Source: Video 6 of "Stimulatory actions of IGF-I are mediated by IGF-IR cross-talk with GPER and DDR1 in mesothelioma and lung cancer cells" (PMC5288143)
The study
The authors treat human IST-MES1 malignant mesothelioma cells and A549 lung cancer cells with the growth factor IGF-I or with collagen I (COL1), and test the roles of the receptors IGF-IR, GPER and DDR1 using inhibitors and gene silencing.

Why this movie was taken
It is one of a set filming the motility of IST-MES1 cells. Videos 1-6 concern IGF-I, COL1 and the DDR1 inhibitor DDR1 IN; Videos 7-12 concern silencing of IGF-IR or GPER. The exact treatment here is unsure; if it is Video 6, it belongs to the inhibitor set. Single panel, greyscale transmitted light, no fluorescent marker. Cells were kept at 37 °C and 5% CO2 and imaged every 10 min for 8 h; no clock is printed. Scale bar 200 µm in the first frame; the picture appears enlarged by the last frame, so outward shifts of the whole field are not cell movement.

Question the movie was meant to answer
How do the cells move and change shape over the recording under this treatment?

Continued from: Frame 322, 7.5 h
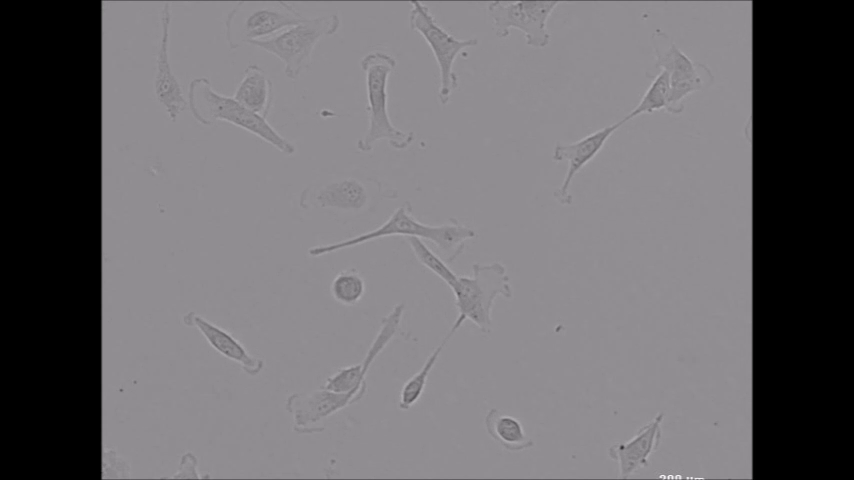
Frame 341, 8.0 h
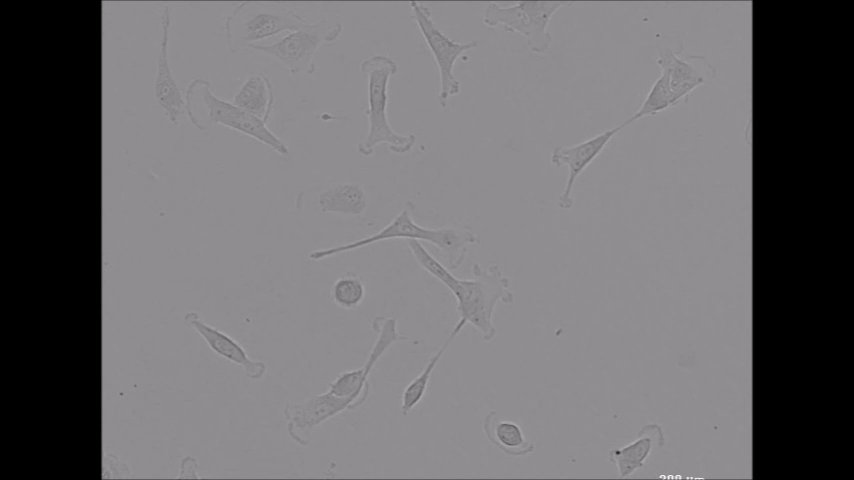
Two cells rebuild protrusion where they have given up an old tip, so remodelling now follows release. The lower-right cell loses its sharp upper process by 7.6 h, then grows a hood of thin lamella around the blunted end. The elongated cell of the lower-left pair draws its upper tip in further, mostly after 7.8 h, and sprouts a small lobe on one side and a fine spike on the other. Tension probably overcame tip adhesion, and Rac–Arp2/3 activity may then have restarted at the freed edge. That regrowth weakens my suggestion that this end was becoming a rear, although the lower cell of the pair has by now crept about 16 µm from its starting place, toward the lamella at the opposite end.

The outer cell of the upper-right chain pulls in its upper process and lower lobe, leaving lamella mainly on its outer side. The cells on either side of the chain's thin link now lie about 81 µm apart, against 65 µm at the start, and the link still holds.

Corrected for drift, most bodies barely move over this half hour; the slender neighbour keeps its contact and its free end tapers again, and the sphere still neither spreads nor divides. Under IGF-I with the DDR1 inhibitor the cells protrude, contract and release, yet rarely crawl. Whether DDR1 inhibition causes this needs a control.

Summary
These sparse mesothelioma cells, treated with IGF-I plus the DDR1 inhibitor according to the film's title card, extend thin lamellae, grip the substrate and contract. Crawling needs protrusion, adhesion and rear release to work in sequence, and here they rarely did. During the first 1.1 h the cells reworked their margins while most bodies stayed put. By 2.2 h the skirted round cell at the top had spread its skirt and begun to flatten. By 3.3 h the small cell at the left had lost its side lamella and become a spindle, shifting about 12 µm. Between 3.7 and 4.4 h the slender cell retracted its free end and moved toward its neighbour while the contact held. After 5.0 h an upper-left cell withdrew a 30 µm spike within ten minutes, and by 5.7 h the lower skirted cell had become oval, keeping a crescent of lamella on one side. From 6.2 h to about 7.4 h the film replays its images from 5.0 to 6.1 h, enlarged by 12%. It then continues without a gap: two cells pulled in processes and rebuilt lamella at the freed ends by 8.0 h. There are 50 different images, one every 10 min, so the labels before the cut run slow (6.1 h is really about 7.3 h). Actomyosin tension and actin growth probably drive these changes but were not measured.

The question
The movie answers the descriptive question well. The cells change shape continually by spreading, lobe growth, retraction and tapering. Once drift is removed, most of the bodies I followed end within about 10 µm of their start and the farthest moves about 21 µm in 8 h. A few creep steadily, at only about 2 µm per hour. Comparing 0.0, 2.2 and 5.7 h shows this best; the 6.5 h frame is replayed footage, while 8.0 h shows late regrowth. On cause, this film alone says nothing, but its companions help. In the film of IGF-I alone, cells migrate into an open gap and one travels very roughly 100-150 µm over 48 image steps; in the vehicle film and in the inhibitor films with vehicle or collagen, most cells stay near their places. That is consistent with the inhibitor blocking IGF-I-driven migration, and in breast cancer cells DDR1 silencing reduces IGF-I-stimulated migration (PMC4599258). It is still one film per condition, the IGF-I field is denser and marked by the authors, and its frame interval is uncertain, so the effect is not established here.

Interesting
1. Contacts act as lasting anchors under load. The slender cell's body creeps toward its contact to the end, and the cells on either side of the thin link in the upper-right chain draw apart from 65 to 81 µm, mostly after 2.8 h, without the link breaking. I am confident of the persistence and stretching, not the mechanism; junctions or local matrix may hold. Imaging N-cadherin and paxillin, then cutting the link by laser, would test it.

2. Two cells regrow lamella at a recently retracted end (7.5-8.0 h). Released tension may restart Rac-driven protrusion there, resetting polarity rather than making that end a rear. I am moderately confident of the regrowth, but the cause is a guess. A Rac biosensor, myosin inhibition and local Rac photoactivation would test it.

3. The smooth sphere stays as fixed as the debris without clearly dividing or spreading, while floating bodies come and go around it, so it is probably attached. It could be in mitotic arrest, senescent or dying. I am confident it persists, but not of its state. DNA and phospho-histone H3 staining, a viability dye and longer imaging would separate these.

